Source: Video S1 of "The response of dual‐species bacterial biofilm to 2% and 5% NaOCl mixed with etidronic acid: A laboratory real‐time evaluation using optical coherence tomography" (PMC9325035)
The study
The authors grow biofilms of Streptococcus oralis J22 and Actinomyces naeslundii T14V-J1 for 4 days on saliva-coated human dentine discs, then expose them to sodium hypochlorite (NaOCl), with or without the chelator etidronic acid (HEDP), under steady laminar flow.

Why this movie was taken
It shows the four irrigants side by side: 2% NaOCl (top left), 2% NaOCl/HEDP (top right), 5% NaOCl (bottom left), 5% NaOCl/HEDP (bottom right); "Dual rinse" is the HEDP product. Each panel is a label-free greyscale optical coherence tomography cross-section (side view) along the disc diameter; brightness is OCT signal intensity. The biofilm lies on the disc, with irrigant above flowing right to left at 0.05 mL/s. Field of view set at 5 mm; biofilm about 250 µm thick before treatment. Recorded at 25 frames/s, shown at 6x speed: Phase I (0-3 min), then Phase II (5-8 min), with a gap between. No clock or numbered scale is visible; the straight white lines are not explained.

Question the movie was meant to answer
How does the biofilm's structure and amount change over time in each irrigant, and does this depend on NaOCl concentration or HEDP?

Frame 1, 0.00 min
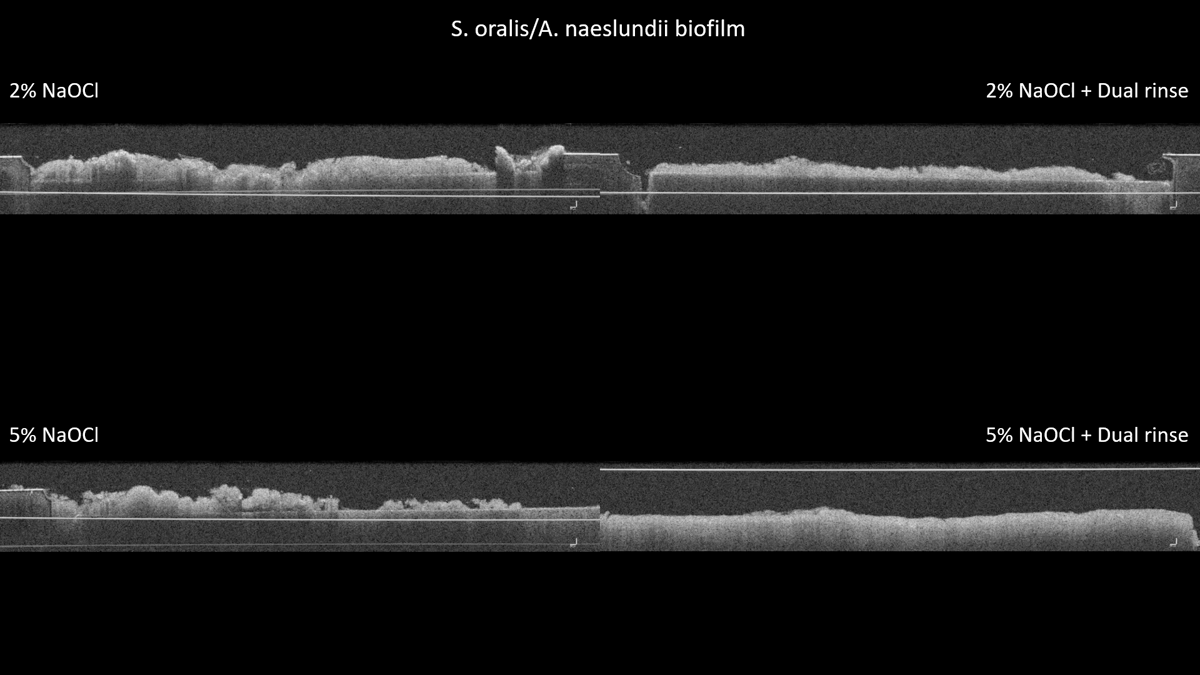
Each panel holds a 4-day community of two early dental-plaque colonisers, *Streptococcus oralis* and *Actinomyces naeslundii*, anchored to dentine through a salivary protein film. In other work such species bind each other through surface adhesins and receptor polysaccharides (PMC2147599); together with a hydrated matrix of polysaccharide, protein and DNA, that bonding makes the layer cohesive and slows the entry of antimicrobials. OCT cannot resolve or separate the species, nor tell live cells from dead: the signal is light backscattered by packed cells and matrix.

Hypochlorite oxidises and chlorinates proteins and lyses cells, but is consumed as it reacts, so its supply and concentration should matter. HEDP chelates calcium, which could weaken ionic bridges in the matrix and the mineral beneath. The experiment tests whether either changes how fast biofilm is lost under gentle flow.

The biofilms still look largely intact, as brightly scattering layers with a distinct upper surface and no widespread detachment. They do not start alike, though. The 5% NaOCl biofilm forms cauliflower-like clusters separated by clefts, with sparse cover upstream. The 2% NaOCl biofilm is mounded and already has bright caps that shadow what lies beneath, perhaps trapped gas. Both HEDP-treated biofilms are more continuous, but at 5% no dentine boundary shows beneath the layer, so its full thickness and attachment cannot be read. Clefts probably expose more surface to irrigant, so each biofilm is best judged against its own start.

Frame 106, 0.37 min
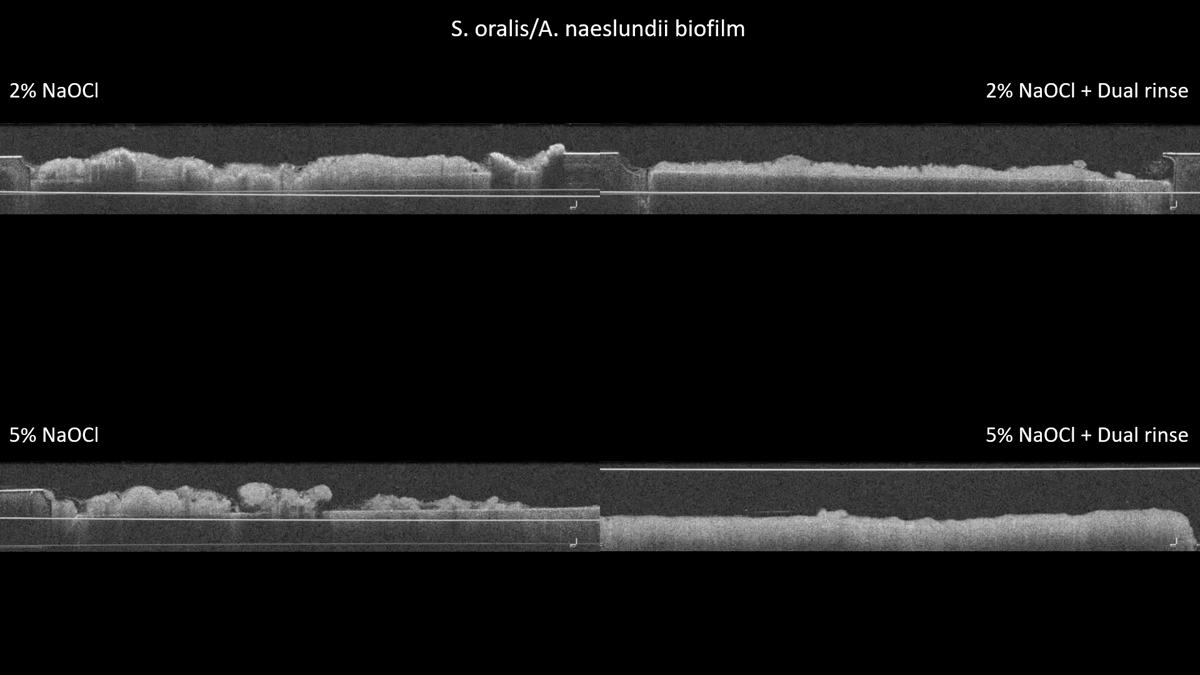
The 5% NaOCl biofilm is losing its hold on the dentine faster than it is dissolving. A neighbouring group of clusters swells, rounds up and rises together, most sharply at the end of the interval, leaving dark gaps beneath and beside it. Because the mass stays in one piece, its attachments near the base are probably failing before its internal bonds. Hypochlorite entering the existing clefts could oxidise the anchoring proteins and matrix from below. Small, brief dark voids hint at gas from the reaction, which may help lift the clusters, but OCT cannot identify it.

With 5% NaOCl/HEDP, the biofilm appears to shed a thin surface layer: loose material hovers just downstream of the low hump midway through, and the hump is then lower and narrower, while the dense layer below stays continuous. Both 2% biofilms keep most of their bulk, changing mainly near their upstream ends. Concentration may matter early, but the 5% NaOCl biofilm also began more open, so this comparison cannot separate the two.

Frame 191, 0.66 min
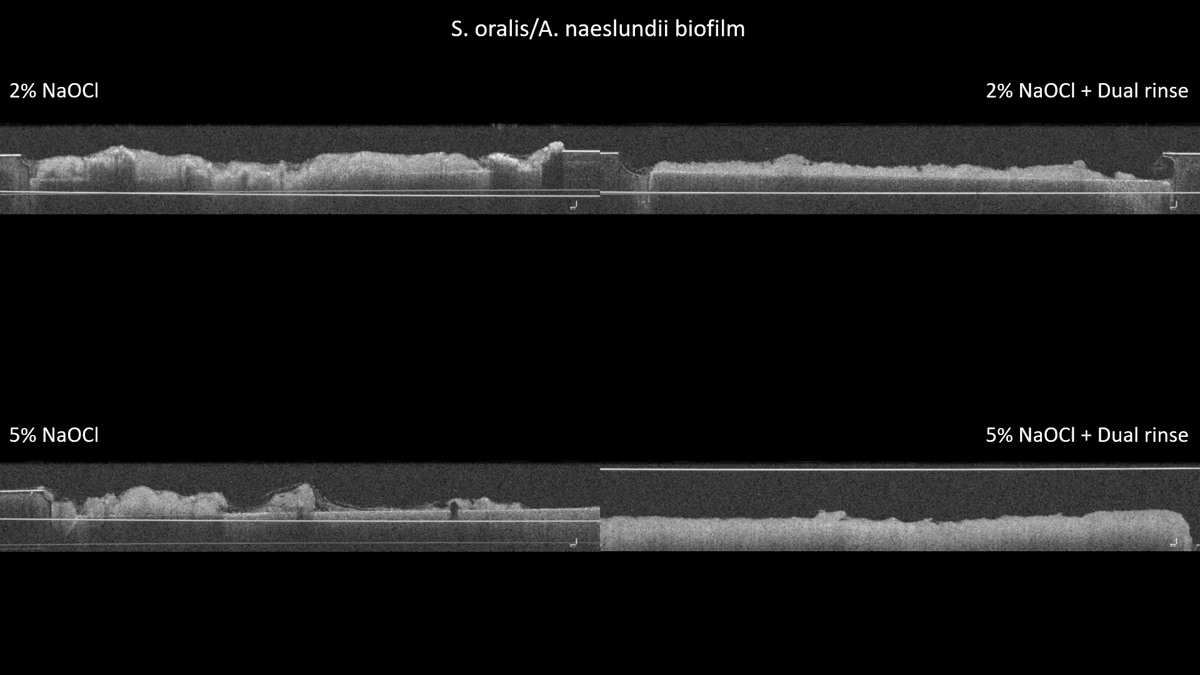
The 5% NaOCl biofilm now sheds a whole cluster, and gas probably does the lifting. The lifted group splits: its rounded downstream part rises almost straight up instead of drifting along the disc, stays briefly tethered by thin strands, then tears free and leaves the section by about 0.60 min. Gentle flow alone should carry it downstream, so buoyant gas fits better; a round dark void also opens between the two parts during the rise. In related biofilms, large bubbles from the base tore pieces away under 10% NaOCl (PMC7328853). Bonds between clusters therefore fail too, though each cluster stays cohesive inside. Hypochlorite is probably cutting the narrow matrix bridges and basal anchors, where little material is present to consume it, before it penetrates the dense cores.

The upstream partner remains as a peaked remnant. Farther upstream a low lump steepens into a peak at 0.64 min and is gone by 0.66 min, leaving fragments and thin matrix sheets trailing over the remnant, so peeling also removes biofilm.

The 5% NaOCl/HEDP biofilm stays continuous, but its surface sinks slightly and its depths scatter more visibly as light penetrates farther: it is probably thinning and loosening. Both 2% biofilms keep their bulk; without HEDP, loose material shifts at the upstream edge. Adding HEDP has not visibly accelerated detachment so far.

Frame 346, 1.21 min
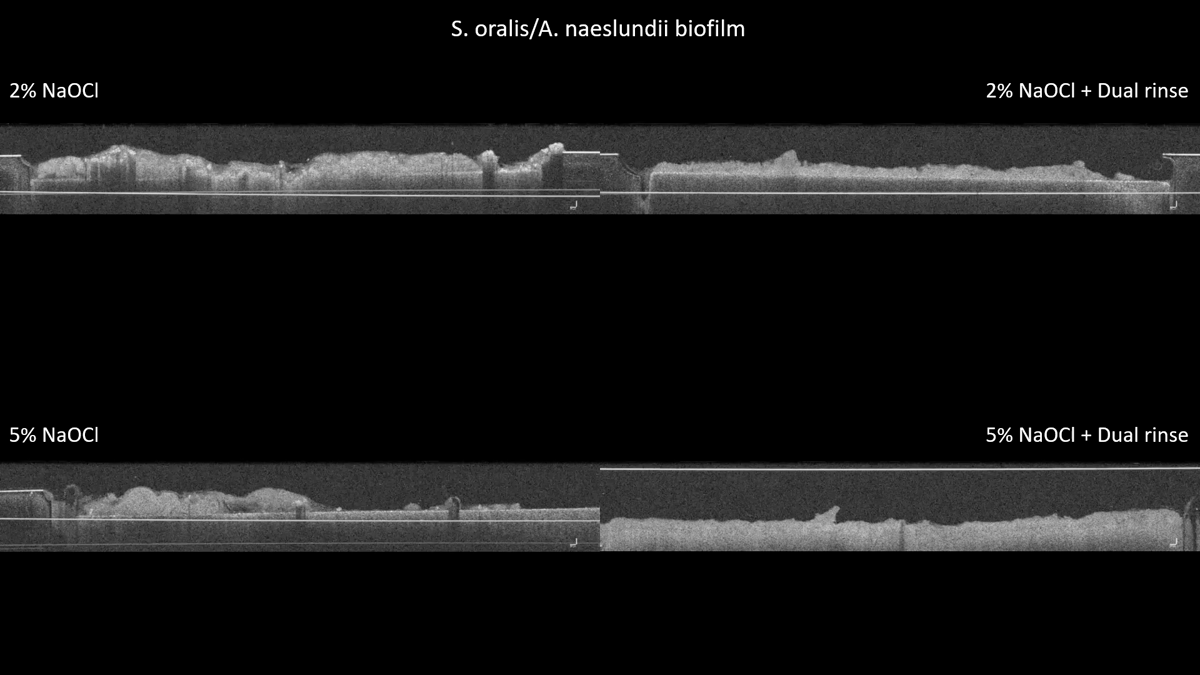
The remaining 5% NaOCl cluster is softening and creeping rather than tearing away. It moves steadily downstream while its peak relaxes into a smooth dome, then spreads and comes to rest against the next clusters. This looks like viscous flow: hypochlorite has probably cut enough matrix polymers and basal anchors for gentle shear to deform and drag the cluster. The earlier idea of a cohesive, protected core therefore needs weakening. The thin sheets trailing upstream settle and disappear, as peeled matrix would. By contrast, the persistent dark-centred arches, one upstream and a new one at the downstream edge, are more bubble-like.

With 2% NaOCl, the loose upstream fragment lifts, tilts and shrinks to a narrow pillar, probably shedding material; its shadow hides what lies beneath.

Both HEDP-treated biofilms keep continuous layers, but neither is unaffected. At 5% the surface has sunk by about a sixth of its visible starting height, with small tufts left standing, so the layer is probably eroding from above. A surface flap also stands up, and at 0.95 min a shadow-casting film arches from its upstream end to the holder. At 2% one hump sharpens. Surviving biofilm dims in all four panels while the irrigant above keeps its brightness, so the packed cells and matrix probably scatter less as they loosen. In the same biofilm model, dimmer layers came away more easily (PMC7328852).

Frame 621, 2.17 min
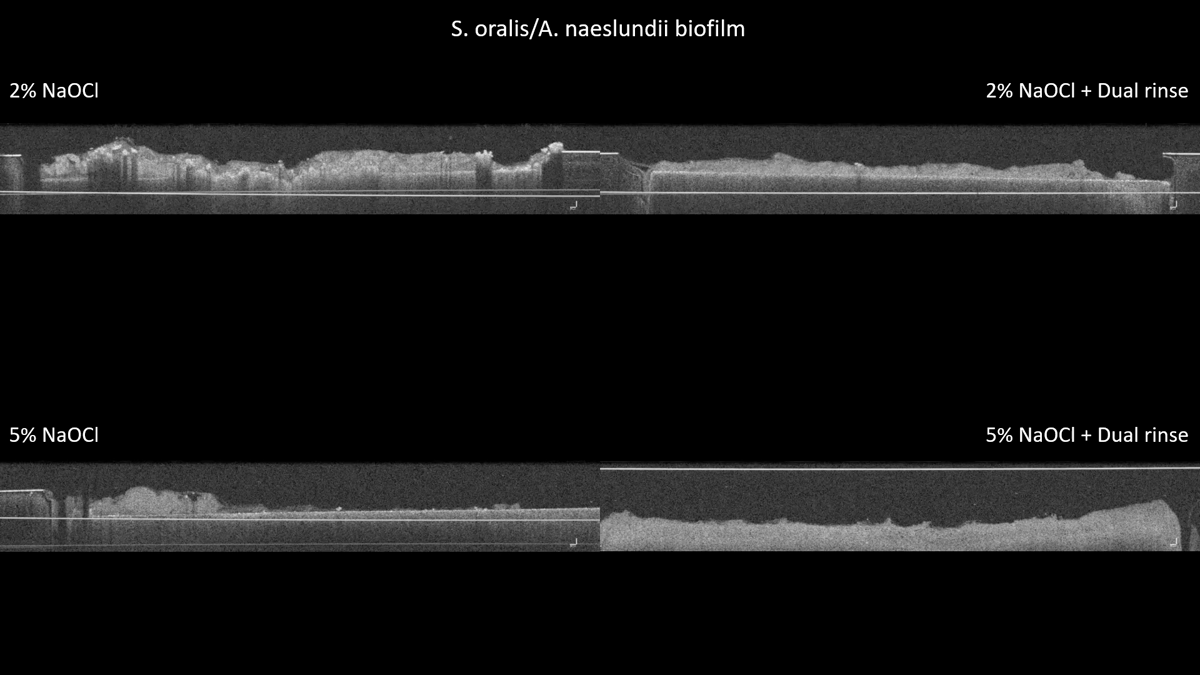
The remaining 5% NaOCl biofilm keeps yielding to flow, so the earlier rest was only a pause. Its softened dome flattens into a sheet that thins upstream, with a bright, shadow-casting body riding on it, then abruptly heaps onto the neighbouring clusters around 1.65 min. By 1.68 min the heap breaks up, and torn fragments pass over the clusters and are swept downstream by about 1.75 min. A compact downstream group is left, with a small void near its top. Weakened anchorage followed by loss of cohesion is therefore the main route of loss. The arches at the downstream edge and upstream both disappear, as collapsing or escaping bubbles would.

With 5% NaOCl/HEDP, pieces peel from the standing flap, which then tears off and slides downstream at 1.50-1.52 min while its base holds. The middle of the layer keeps sinking until about 1.8 min, to roughly three quarters of its visible starting height, so the surface is wearing down well beyond the flap. The upstream end instead swells into a rounded shoulder beside the thin arch at the holder. Matrix swelling or trapped gas could raise it, so height alone is not gained biomass.

With 2% NaOCl, the downstream mound becomes rougher, its bright, shadow-casting spots suggest gas pockets, and its edge recedes from the holder. With 2% NaOCl/HEDP, the sharpened hump lowers and the layer persists, but it continues to dim.

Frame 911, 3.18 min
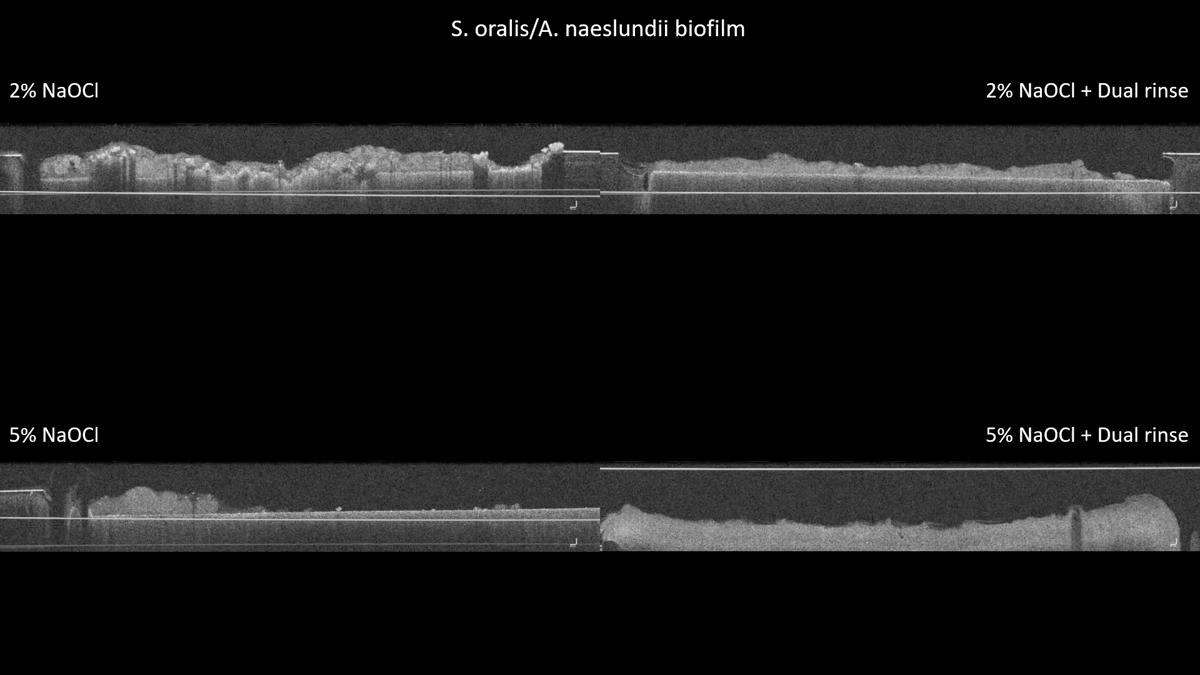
The 5% NaOCl/HEDP biofilm is now deforming most at its two ends, while its middle no longer sinks. The upstream shoulder grows into a broad, overhanging dome, and from about 2.5 min the downstream end also rises into a rounded lip, while small tufts in between wear down. From about 2.9 min a dark cavity appears under that lip and grows as it rises, so trapped gas is probably helping to lift this margin; matrix swelling could contribute, especially upstream where no cavity shows. The dentine is out of view, so separation from it is not seen directly. The narrow dark column that appears in the upstream shoulder near 3 min lies under a small surface body, so it is more likely a bubble's shadow than a crack.

With 2% NaOCl, the downstream mound loses loose surface material and becomes smoother, while dark pockets open inside it and, from about 2.8 min, inside the central mound. Irrigant has probably reached the interior, with gas or local dissolution hollowing the biofilm before its outline collapses.

The compact 5% NaOCl remnant holds its place, suggesting better anchorage or shelter there. The 2% NaOCl/HEDP layer keeps its outline as its interior slowly dims, so a stable height need not mean an unaltered biofilm.

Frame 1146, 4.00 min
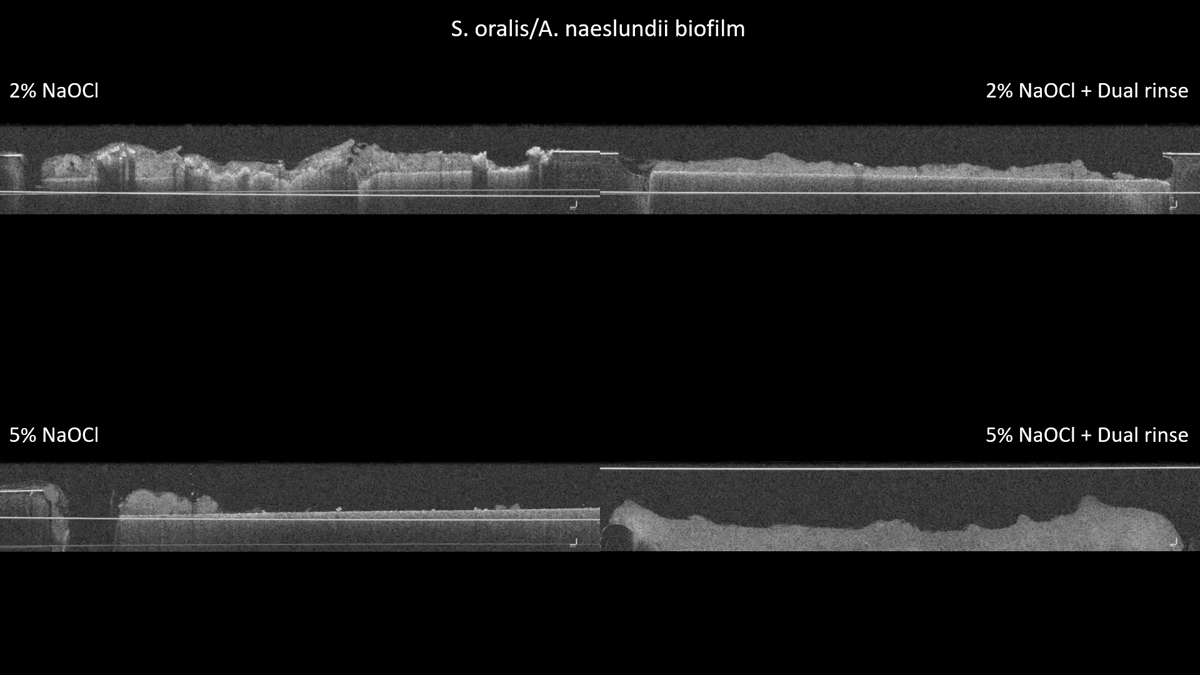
Gas is probably opening the 2% NaOCl biofilm from within. The hollowed central mound first steepens, then between about 3.9 and 4.0 min tears at its crest, and dark pockets open beneath the lifted edge. Successive views capture this tearing as rapid but continuous, supporting hollowing before collapse. A thin flap also stands up on the downstream mound.

With 5% NaOCl/HEDP, the narrow column and its surface body vanish together by 3.59 min and return together by 3.93 min, as a bubble and its shadow would. At 3.95 min the downstream lip drops by nearly a fifth just as the cavity beneath it disappears. The lip was therefore propped up, probably by gas that escaped.

Beside the 5% NaOCl remnant, a rounded, speckled body grows from 3.63 min and becomes a dark, thin-rimmed form by 3.98 min, most likely a bubble.

Both 5% biofilms then jump at 4.00 min, the first sign of the unrecorded gap between treatment phases. The 5% NaOCl/HEDP dome reappears as a peak farther downstream, its opposite lip stands tall again over a larger cavity, and the middle is lower. The 5% NaOCl remnant has lost its downstream flank, but so has the dentine signal below, so shadowing may mimic loss. These changes need not have been rapid.

The 2% NaOCl/HEDP layer keeps its outline, though it remains dimmer than at the start.

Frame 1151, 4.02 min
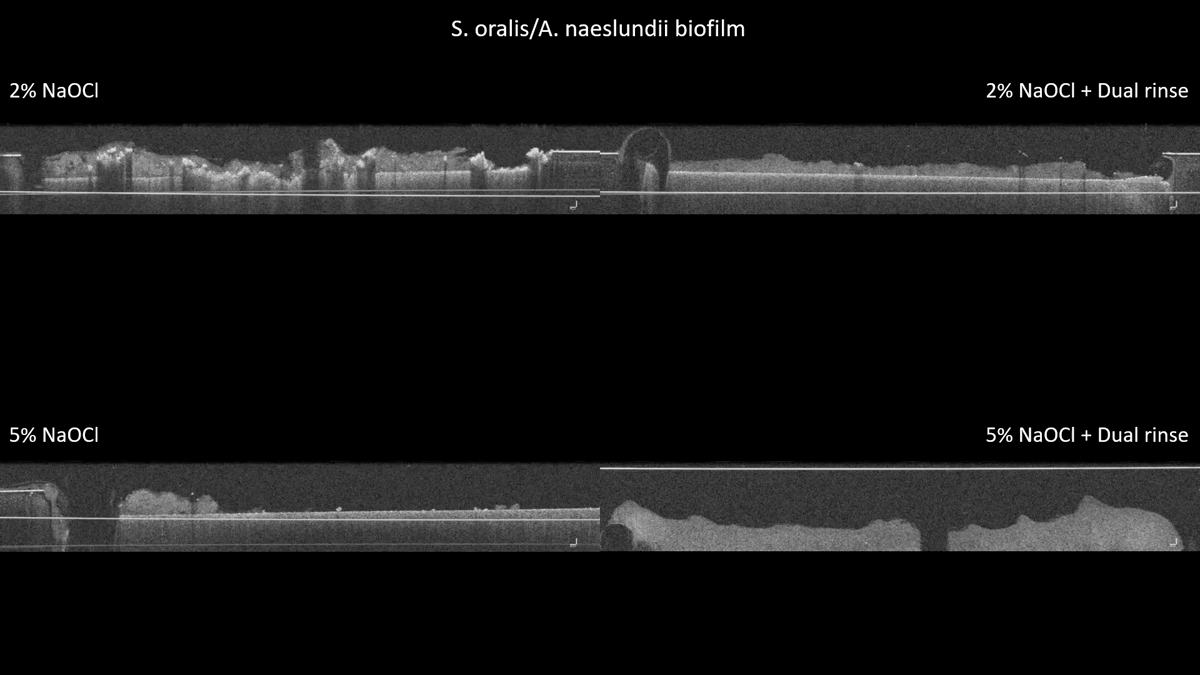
The two 2% biofilms now cross the unrecorded gap as well, 2% NaOCl/HEDP first and 2% NaOCl a moment later; both 5% biofilms had already jumped at 4.00 min. The abrupt changes therefore represent accumulated, unseen effects rather than sudden failure.

With 2% NaOCl, the hollowed central mound has broken down into a narrow peak and smaller fragments, and the flap on the downstream mound is gone. This fits failure of a matrix weakened from within. The dark column between the fragments also cuts through the dentine signal, so shadowing contributes and missing signal is not all lost biofilm.

The 2% NaOCl/HEDP biofilm loses its upstream hump, with flecks nearby suggesting shedding, but its main layer stays attached. That layer is markedly dimmer than just before the gap, while the dentine boundary beneath stays as bright. The layer has probably lost scattering cells or matrix without losing height. A large, thin-rimmed bubble now sits at its downstream edge. The surviving 2% NaOCl biofilm dims too.

The 5% NaOCl/HEDP outline largely persists beside a new straight-sided dark column, more likely a shadow than a cleft. The 5% NaOCl remnant is unchanged within this brief interval.

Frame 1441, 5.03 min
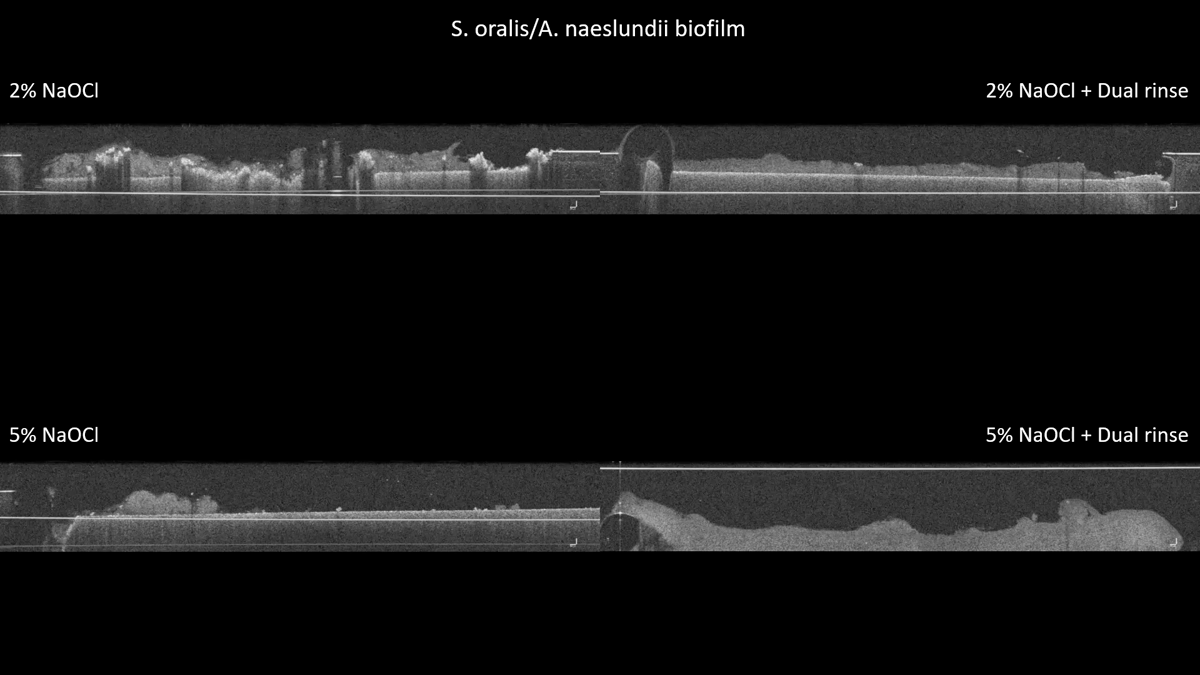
Gas is still breaking up the 2% NaOCl biofilm. At 4.26 min a thin-rimmed, dark-centred bubble appears between the central peak and the upstream mound, and by 4.28 min the peak has given way to streaks above a dark gap that then barely changes. The bubble probably burst or spread and tore the weakened peak. Dentine is obscured too, so gas may still hide surviving biofilm there. The upstream mound's edge gradually peels into an upright flap.

Clearing shadows show that some apparent loss was never loss. With 5% NaOCl/HEDP, the straight-sided dark column goes by 4.19 min and uncovers continuous biofilm. With 5% NaOCl, the dark zone downstream of the remnant clears by 4.50 min as the body beside the holder goes, probably a bubble. Dentine reappears there nearly bare, so the flank's disappearance was partly masking, but little biofilm remains. The lobed remnant itself holds.

The 5% NaOCl/HEDP matrix keeps yielding locally: its upstream peak rounds into a knob from about 4.36 min, then becomes undercut, probably because weakened material is deforming and tearing under shear. The smooth dark cavity beneath the downstream lip grows steadily as the lip rises, so trapped gas is probably pushing it up.

The 2% NaOCl/HEDP layer and its bubble persist.

